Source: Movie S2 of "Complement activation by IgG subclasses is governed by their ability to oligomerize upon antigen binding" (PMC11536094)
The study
The authors compare the four human IgG subclasses, and mutants of them, on antigen-bearing membranes and cells. They image the bound antibodies by high-speed atomic force microscopy (HS-AFM) and measure complement binding and lysis in other assays.

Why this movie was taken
It is a second example, besides Movie S1, of unmutated anti-DNP IgG3 on a supported lipid bilayer containing DNP-labelled lipids (DNP is the antigen). There are no cells and no fluorescence: a tip scans the surface in liquid at room temperature, and colour gives height, from dark (0 nm) to bright (16 nm). The caption lists one IgG3 hexamer, one tetramer and monomers; the authors assign such identities from lateral size, symmetry and mobility. The two frames supplied carry no labels, clock or scale bar. Single panel, 200 x 200 nm (100 x 100 pixels scanned; file 200 x 200, so about 1 nm per file pixel), 2 s per frame, 24 frames (about 46 s if no frames were dropped).

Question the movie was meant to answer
How high do IgG3 assemblies of different sizes stand above the membrane, and does their height vary over time?

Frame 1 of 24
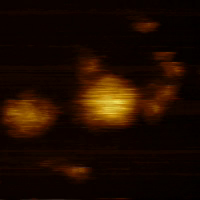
Human IgG3 antibodies are bound through their Fab arms to DNP on lipids of a supported bilayer, with no complement present to read them out. How fluid this bilayer is cannot be told from one frame; a comparable DNP-bilayer system imaged by HS-AFM was gel-phase (PMC12257888). IgG3 has an unusually long, flexible hinge between its Fabs and Fc. From other work, antigen-bound IgGs can associate through Fc-Fc contacts into oligomers up to hexamers, whose ring of Fcs gives C1q a high-avidity platform to start the classical complement pathway. The movie asks how high that platform stands and how steady it is, which could affect how close to the membrane complement products are deposited.

Assemblies of different sizes already coexist. The largest and tallest, roughly 55-60 nm across including tip broadening, is probably the hexamer; its lower, slightly smaller neighbour is probably the tetramer, though subunits are not resolved in either. Small, low particles, some beside the large assembly, are probably monomers. Several have abruptly cut edges, as expected if they diffuse or flex between scan lines (about 20 ms each), so one molecule may appear twice. Line-to-line height streaks across the large assembly suggest Fcs moving on flexible hinges, but tip forces and feedback noise could contribute. One frame cannot show whether its height varies over seconds, or whether adjacent monomers are joining or leaving.

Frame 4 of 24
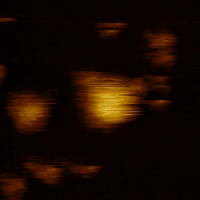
Over about 6 s, the IgG3 assemblies sort by mobility: the probable hexamer and tetramer hold their places while most small, low particles, probably monomers, change position or appear as cut-off slices. Many Fab-DNP anchors probably make a large oligomer slow to diffuse and unlikely to detach, whereas a monomer has at most two lipid anchors.

The hexamer remains the tallest, and its line-to-line streaks persist, consistent with Fcs still moving on long hinges. Its core dips by about 1 nm and then recovers, so no sustained rise or collapse is evident. The tetramer's footprint shrinks frame by frame, by about a third in all, and its height falls only slightly. Its arms may be drawing in, or a subunit may have left, but no departing particle was caught and scanning variation could contribute.

Beside the hexamer, one neighbour remained in contact for several seconds and now appears only as a low shoulder; the other has broken into separate slices, probably moving during the scan. These look like transient encounters, but neither stable joining nor dissociation is established. Additional monomers near the tetramer's side of the field probably diffused in, although binding from solution is possible.

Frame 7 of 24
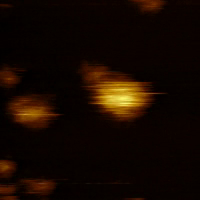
The hexamer is tethered but not locked in place: its tall part has crept roughly 10 nm away from the nearly stationary tetramer, so this is not stage drift alone and revises my earlier remark that it held its place. Both of its flanks moved the same way, so slow diffusion of the whole multi-anchored assembly is likely, though a shift in how its Fcs lean could contribute.

Its core also stands about 1 nm higher than before, and the tall region is more compact. The tetramer did not rise with it, so this is not a general change in imaging height. The Fcs may be sitting more upright on their long hinges, but the rise is no larger than the line-to-line flicker, so a lasting change is unproven. The tetramer has not recovered its first width: it reached its smallest footprint about 2 s ago, roughly half the original, and is still narrow and low. That makes a passing scan fault less likely, but drawn-in arms and subunit loss both remain possible.

A low particle, probably a monomer, has kept contact with one flank of the hexamer without rising to its height, so it has probably not joined the Fc ring; a splayed arm could look similar. The opposite neighbour is no longer distinguishable. Two free particles near the tetramer's side met briefly, then were no longer paired, suggesting a weak encounter.

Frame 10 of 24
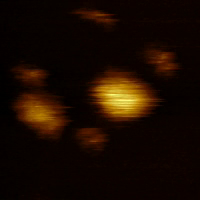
Monomers keep diffusing and meeting the larger IgG3 assemblies, and the tetramer has grown during these contacts. The low particle on the hexamer's flank stayed for about 2 s more, then ceased to be distinct as the tall region broadened toward that side. It may have detached, or docked and been lifted by Fc-Fc contacts. A closed hexamer should have no free Fc position, so docking would imply an incomplete ring; leaning Fcs could also explain the broadening.

A mobile particle, or two, met the tetramer, which now has an elongated lobe on that side while a separate low particle lies between it and the hexamer. The tetramer's footprint is about half as large again as 6 s earlier and its core about 1 nm higher, reversing its earlier shrinkage. Recruitment of a monomer would fit, but so would a brief encounter or splayed arms, and because some monomers also look larger now, part of the growth is probably tip broadening.

The hexamer's peak stays near its previous height apart from line-to-line flicker, and the tetramer remains clearly lower. The height difference therefore persists through these contacts, with no sign of a collapse.

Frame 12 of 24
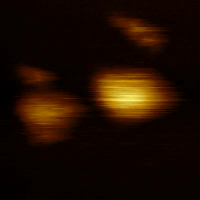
Monomers continue to exchange contacts with the larger IgG3 assemblies, still with no clear case of lasting recruitment. The one above the tetramer touched it and then separated again within about 4 s. In force measurements on DNP bilayers, IgG3 Fc-Fc bonds came apart slowly, at about 0.07 per second (PMC12257888), so so short a touch was more likely a glancing contact than a docked Fc. The tetramer's earlier lobe shrank while its footprint stayed large, so recruitment there remains open. A new, monomer-height lobe then appeared on the tetramer just as the particle lying between the assemblies vanished. That particle probably diffused about 45 nm to reach it, but it could instead have detached or slipped beside the hexamer.

On the hexamer's far side, two separate monomers gave way to one diagonal, sliced shape with about the area of two: most likely they met, though one may have moved during the scan while the other left or reached the hexamer's flank.

The hexamer now has a wider, low shoulder, yet its peak is essentially unchanged and stays well above the tetramer. Both assemblies are broadened along the scan lines, so poorer tip tracking may explain much of their apparent growth.

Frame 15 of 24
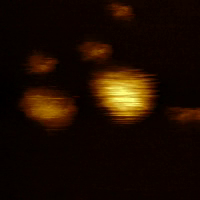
The monomers' contacts again prove short-lived, while the two large IgG3 assemblies persist. The diagonal shape beyond the hexamer opened into two low particles over about 4 s, so two monomers most likely met and parted. One stayed near the top edge; the other probably diffused about 55 nm within one frame to lie beside the hexamer, though a different molecule could have arrived.

The tetramer's lobe shifted, then was lost as its outline became compact, and its height is about the same as at the start of the interval. The newest contact therefore left no mark, although no departing monomer was caught. The tetramer is still about half as large again as before monomers first met it, so an earlier recruitment is not excluded. The monomer above it has moved clear.

The hexamer lost its low shoulder as a faint, then clearer, particle appeared beyond that flank. A loosely associated monomer may have left, but arrival from outside the field or better tip tracking fits too. Its core is about 1 nm higher while the tetramer's is not, yet it is broken by lower scan lines, as upright, moving Fcs might produce; the rise is only just beyond flicker.

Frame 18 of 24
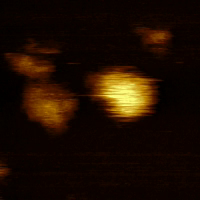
The hexamer's Fc platform now stands clearly higher: averaged over its core, it is roughly 2 nm above its level a few seconds earlier and about 3 nm above its first frames, and has stayed so for two frames. The tetramer in the same scans did not rise, so a general gain in imaging height cannot explain it, and averaging over lines makes it larger than the line-to-line flicker. More upright Fcs on extended hinges are the likely cause, though an added subunit or a change in tip force on this tall object could contribute.

A monomer near the tetramer appears to have gained a partner. It drifted toward the tetramer, then became a two-lobed, still low shape touching it, and by this frame the two-lobed shape is almost separate from the tetramer. Two monomers probably met, but one splayed IgG3 or a molecule moving during the scan, as the slices above suggest, could look similar.

The monomer beside the hexamer shrank to a slice and was lost as a low shoulder formed on that flank. It may have docked without being lifted to the Fc platform, diffused away, or become the new partner beside the tetramer. Another monomer moved about 45 nm, while the one beyond the hexamer is no longer visible. The tetramer gained a pointed lobe without height gain, suggesting rearranged arms or subunits.

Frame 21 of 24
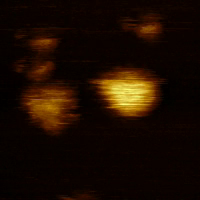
Two IgG3 monomers now stand apart beside the tetramer, which strengthens the reading that one had gained a partner but shows that the pair was not held tightly. The two-lobed shape and the slices above it became two separate low particles, about 35 nm apart, then 27 nm, each at full monomer height. Their meeting was therefore an encounter of two molecules, without a stable Fc-Fc bond between them.

Each of them, like the monomer beyond the hexamer, has a fainter side lobe roughly 20 nm away. A long hinge could let Fc and Fabs splay that far, but independent molecules should splay in different directions, and here every lobe lies on the same side at nearly the same offset. Such lobes were not seen on most earlier monomers. A change at the tip or a pull along the scan direction is therefore the likelier cause, and these lobes are poor evidence for hinge flexing.

The hexamer's low shoulder toward the tetramer persisted for about 4 s, then shrank to thin streaks with no monomer seen leaving. A withdrawn arm, detachment or rearrangement could explain that. Its core stayed high for about 2 s more, then fell by roughly 1 nm, so the greatest height did not last, although it remains above its first level. An abrupt step near its upper edge suggests Fcs tilting mid-scan, or a tracking jump. The tetramer keeps its pointed lobe and remains clearly lower.

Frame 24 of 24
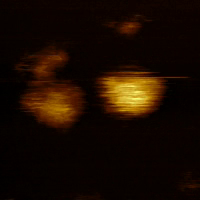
Two IgG3 monomers next to the tetramer stay neighbours, drift against it, then run together into one diagonal shape that is almost clear of it by the final frame. The shape remains low, so a weak pairing or side-by-side contact is likelier than a new Fc platform, and its stability is untested.

The monomer beyond the hexamer briefly appeared as two slices about 45 nm apart, one ending on the scan line where the other began, then as one particle near the new site. One molecule probably hopped mid-scan, which suggests that its Fabs can release and rebind, or that the lipids they hold can move, within a fraction of a second. The same one-sided faint lobe accompanies both slices and the other monomers, which again points to the tip or scan more than to splayed arms. Another monomer appears to have diffused in from the corner.

The tetramer's pointed lobe has rounded off without a lasting height gain, favouring flexing over recruitment. The hexamer's core fell by about 1.5 nm at the start of the interval and ends roughly 1 nm lower, while the tetramer did not fall. Over about 46 s, then, its Fc platform rose by about 3 nm and lost about half of that gain, always staying well above the tetramer, with no collapse to the tetramer's level or proven change in subunit number.

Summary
Human IgG3 binds DNP-lipids through its Fabs. In other work, antigen-bound IgGs associate through Fc-Fc contacts into oligomers up to hexamers, which bind C1q with high avidity. Here a probable hexamer, a lower probable tetramer and several monomers coexist from 0 s, and both large assemblies persist to about 46 s, so assembly itself was not seen.

Both end roughly 25 nm from where they started, in a similar direction, with their centre spacing back near 80 nm after rising to about 90 nm at 12 s. Much of that shift may therefore be stage drift. The hexamer's early creep away from the tetramer was relative motion, but it reversed.

Monomers moved much more, probably because they have only two lipid anchors. They touched the hexamer's flank (0-14 s) and the tetramer (around 16-22 s, 32 s and 38-46 s), without proven recruitment. The tetramer's footprint halved over the first 10 s and regrew by about 18 s, as monomers met it; arms, subunits and tip broadening could all contribute. The hexamer's core was tallest around 32-36 s and lower by 46 s.

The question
The movie answers this partly. Height rises with assembly size in all 24 frames: monomers are lowest, the tetramer intermediate and the hexamer tallest. If the height scale is even, they stand about 5-6.5, 6-8.5 and 10.5-14 nm above the bilayer, respectively, averaging over the core of each large assembly. Electron tomography put IgG3 platforms at about 22 nm above liposomes and IgG1 platforms at about 11 nm (PMC10328927), so this platform probably leans, has a folded hinge or is pressed down by the tip.

Height does vary. The hexamer's core averaged about 11 nm in the first 10 s, about 14 nm at 32-36 s and about 12.3 nm in the last 6 s. The tetramer in the same scans did not follow it, so a general imaging change is unlikely, although tip force on the tallest object could still contribute. The hexamer never falls to the tetramer's height. One example of each large assembly cannot establish a general relation, and the subunit counts are not resolved here.

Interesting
1. Monomers contact large assemblies for seconds without being lifted to their height. On similar bilayers, two-armed binding was reported to block sideways joining, with growth instead by recruitment from solution, and IgG3 Fc-Fc bonds lasted about 14 s once formed (PMC12257888). Contacts of 2-4 s are therefore more likely glancing than docked. I am moderately sure contacts are brief, but less sure none joined, because the tetramer stayed larger after its first contacts. Test with longer movies at higher IgG3 density, comparing single-Fab IgG3 and mutants that weaken or strengthen Fc-Fc contacts.

2. A monomer near the end probably hopped about 45 nm mid-scan. Its Fabs may release and rebind, its lipids may slide, or the tip may push it. Other monomers moved roughly 10-55 nm in 2 s, far less than expected on a freely fluid bilayer. I am moderately sure it was one molecule. Test with single-Fab IgG3, different scan forces and single-molecule fluorescence tracking.

3. The hexamer's platform rises and sinks by about 3 nm over tens of seconds, beyond its line-to-line flicker. An IgG1 hexamer in Movie S3, with a short hinge, held its height to within about 1 nm for most of that movie, so the long IgG3 hinge may be responsible. Confidence is moderate for the change and low for the cause, with one hexamer of each. The monomers' side lobes, about 20 nm away and all on one side, probably come from the tip or scan and should not count as hinge flexing. Test with repeated scans at fixed force and rotated scan direction, hinge-shortened IgG3, and C1q addition, which might steady the platform.

